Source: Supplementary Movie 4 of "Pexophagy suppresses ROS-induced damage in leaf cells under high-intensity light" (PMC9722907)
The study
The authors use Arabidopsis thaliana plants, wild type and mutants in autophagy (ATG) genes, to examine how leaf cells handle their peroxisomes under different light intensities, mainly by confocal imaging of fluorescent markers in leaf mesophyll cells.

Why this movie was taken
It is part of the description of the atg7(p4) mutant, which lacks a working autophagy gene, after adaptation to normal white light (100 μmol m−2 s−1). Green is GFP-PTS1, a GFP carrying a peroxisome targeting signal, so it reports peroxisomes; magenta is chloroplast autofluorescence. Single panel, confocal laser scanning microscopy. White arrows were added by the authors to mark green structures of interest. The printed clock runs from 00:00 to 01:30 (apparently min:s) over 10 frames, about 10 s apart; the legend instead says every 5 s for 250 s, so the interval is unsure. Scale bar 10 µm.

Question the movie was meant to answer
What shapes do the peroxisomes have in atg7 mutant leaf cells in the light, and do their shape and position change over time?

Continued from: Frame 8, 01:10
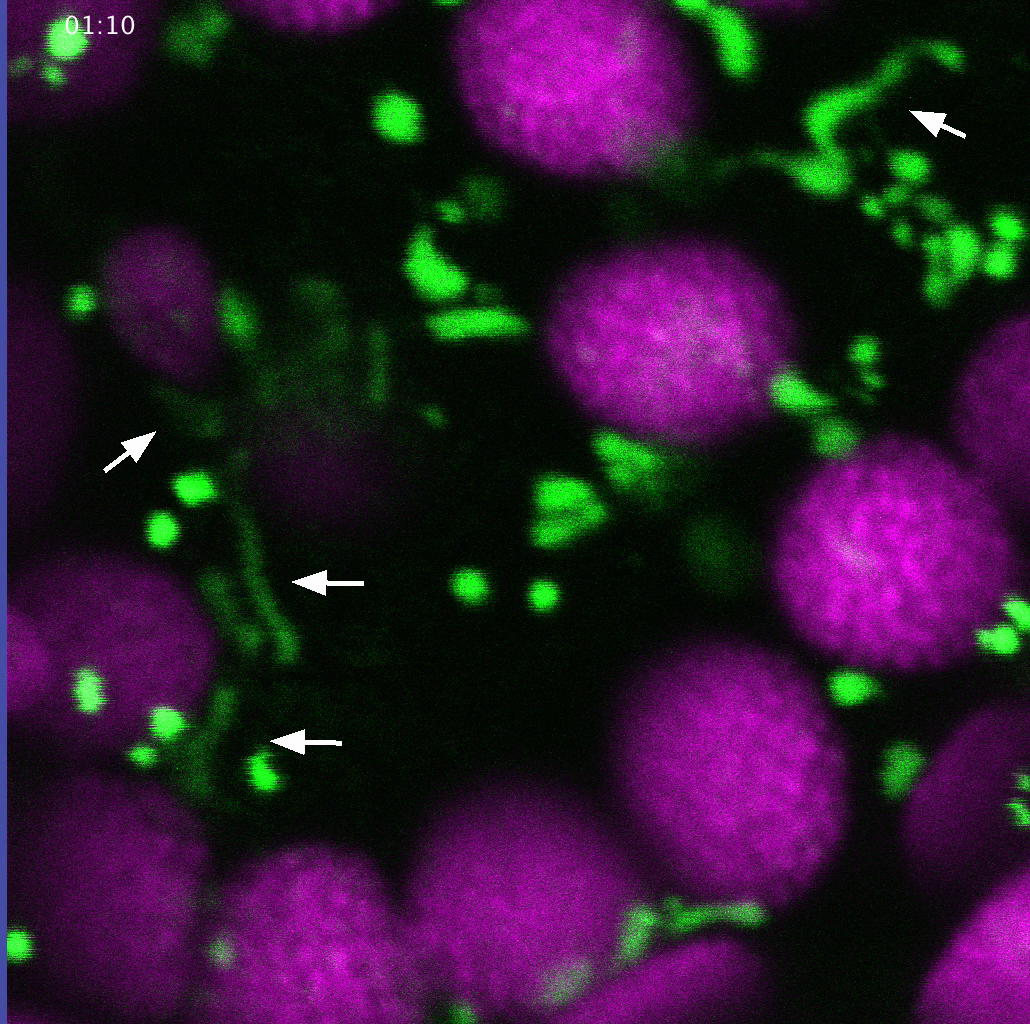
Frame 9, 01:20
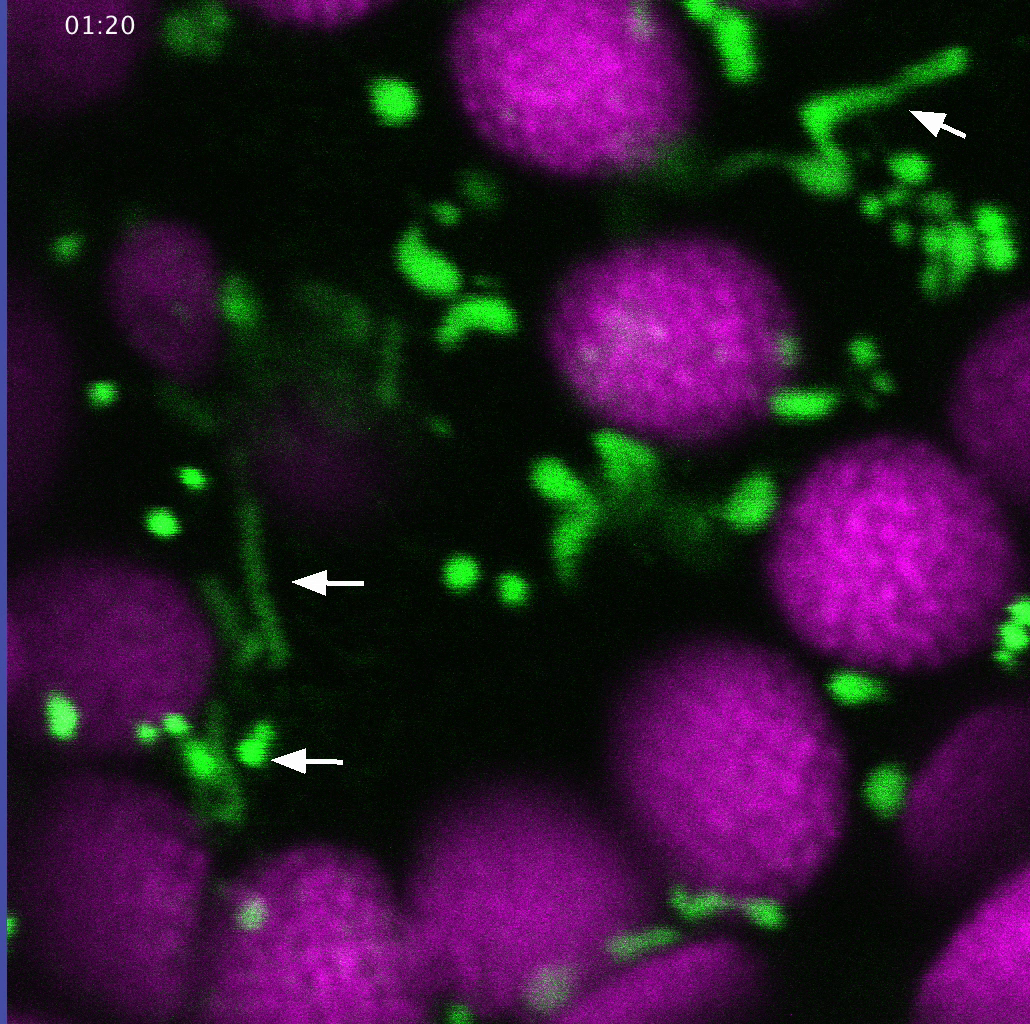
The long, dim tubules remain the steadier part of this population while bright peroxisomes again meet and leave them. The stalk and its near-parallel neighbour have hardly moved, whereas a bright body now lies against the lower tubule, whose foot appears to curl into a faint loop. Since that tubule had just lost a bright partner, repeated contact fits better than a fixed swelling, though matrix flow within one organelle is possible. The crescent nearby has become a two-lobed body.

The central clump has loosened: its compact core has opened into elongated, branching bodies. A bright peroxisome now sits roughly 4 µm away beside a chloroplast. The clump has lost almost no bright area, so this one more likely travelled in, or rose into the focal plane, than left the clump.

The smooth rod has bent into a lobed form of the same area, consistent with two aligned peroxisomes or one flexible one. The tapered tubule has straightened, probably under cytoskeletal pull, still joined to its base. All this shows remodelling continuing without ATG7.

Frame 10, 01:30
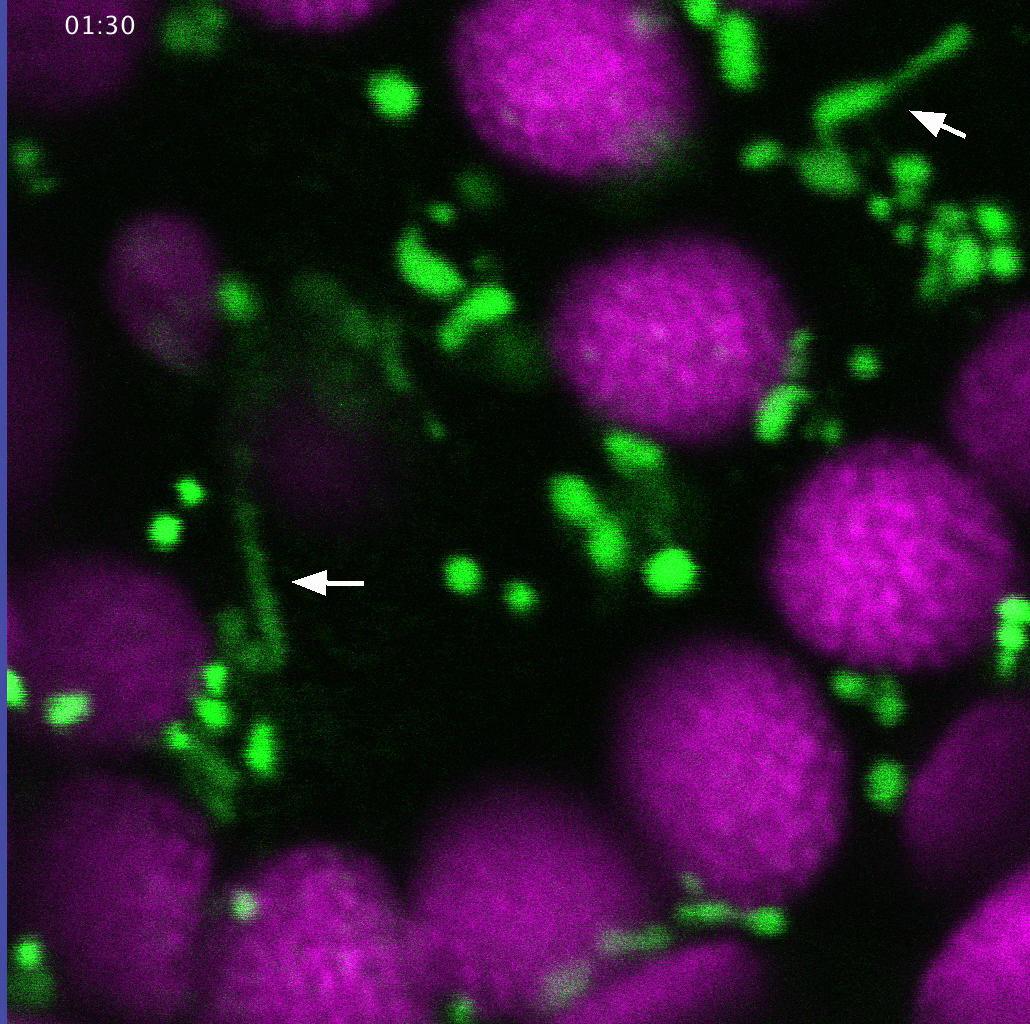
The peroxisomes keep exchanging partners and redistributing their matrix to the end of the movie. The bright peroxisome beside the chloroplast has gone, and a round one about 1.4 µm wide now lies about 3 µm from where it was, at the edge of the central clump. It may be the same organelle, rounded up after crossing back, or a blurred body that had hovered there and has now come into focus. The clump's core has narrowed to a two-lobed body, with a separate one under the chloroplast, further evidence of loose association.

The tapered tubule is now swollen near its base and thin toward its tip, which suggests matrix flow along one lumen. Its basal body's process has lost its thin form, and a bright rounded body sits close by with only a faint bridge: retraction into a bead, fission or a passing peroxisome would all fit.

The stalk stays put, but its near-parallel neighbour has shortened and hooks under the stalk's foot. Bright peroxisomes now line up between this hook and the lower tubule, one touching that tubule's upper end. The tubule's loop is gone, so it was transient. Without ATG7, then, round, tubular and clustered peroxisomes coexist and mostly remain dynamic; whether they are damaged, this movie cannot show.

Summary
In mesophyll cells, peroxisomes share photorespiration with chloroplasts. Damaged ones are normally removed by autophagy, which the atg7 mutant lacks. Import still works, since GFP-PTS1 stays concentrated inside the organelles. From 00:00 the population mixes round peroxisomes about 1 µm wide, rods, tubules and clumps. Within 10 s many move or reshape while the chloroplasts stay still, probably through actin-myosin transport, though neither is labelled. An aggregate beside a chloroplast loosens (00:10), and one member seems to draw out into a thin, dim tubule by 00:40. In another cluster, a tubule several micrometres long straightens (00:20), then necks and almost loses its link to the body at its base (00:30); both links are restored by 00:50, so no division followed. Beside the chloroplast, a dim mesh (00:20) resolves into an apparent fork (00:40) whose arms are lost by 00:50, through retraction, sliding apart or focus. Its stalk then holds its place to 01:30 while bright peroxisomes meet and leave the tubules around it. The central clump persists but opens and loses members from 00:50, whereas the cluster beside the long tubule stays together but rearranges.

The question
The peroxisomes of this atg7 leaf are round, rod-like, tubular and clustered, and a ring appears once (00:20). Many change shape and position within 10 to 20 s by the printed clock. The loosening aggregate (00:00 to 00:40), the long tubule (00:00, 00:30, 00:50) and the separating pair (00:50 to 01:00) show this best. The authors' legend calls the arrowed structures peroxules formed from aggregates; the aggregate's member and the process that shortens and re-extends (00:00 to 00:20) fit that well, the fork less certainly. Motility is uneven: one dim tubule stays put from 00:50 to 01:30. The movie answers clearly that shapes are diverse and dynamic, but only partly for individual fates and speeds, because a single optical section every 10 s cannot separate fission, fusion, contact and loss of focus. Strongly elongated peroxisomes are rarer in the authors' wild-type movie and also in their other atg7 movie, both at coarser scale, so this field was probably chosen for its peroxules and cannot by itself tie them to loss of ATG7.

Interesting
1. Dim tubules persist while bright, compact peroxisomes come and go (00:50 to 01:30). One such tubule seems to derive from a bright rod that lengthened, thinned and dimmed (00:10 to 00:40), so dimness may be matrix spread along a thin lumen; stronger anchoring or defocus could add to the contrast. The contrast is fairly clear, its cause uncertain. Fast z-stacks with a peroxisomal membrane marker, and FRAP or photoactivatable GFP for lumen continuity, would test it.

2. The body at the long tubule's base has a thin process from the start. It shortens and brightens (00:10), re-extends to about 2 µm (00:20), is beaded at 01:00 and smooth at 01:10, and is replaced by a nearby rounded body at 01:30. The early shortening makes retraction into a bead plausible, but fission or a passing peroxisome is not excluded. In other work peroxules are tied to reactive oxygen, and a review takes those in atg7 leaves as a sign of high ROS (PMC12404776); this movie does not measure it. Faster volume imaging with tagged DRP3A and PEX11, or actin disruption, would help.

3. The cluster beside that tubule stays together for the whole movie while its members rearrange, suggesting tethering rather than fusion, perhaps of uncleared, damaged peroxisomes: in atg2 leaves, aggregated peroxisomes are highly oxidised and rich in inactive catalase (PMC3986517). Persistence is moderately certain, damage here speculative. Peroxisomal roGFP2, electron microscopy, and comparison with wild type and ATG7-complemented plants would test this.

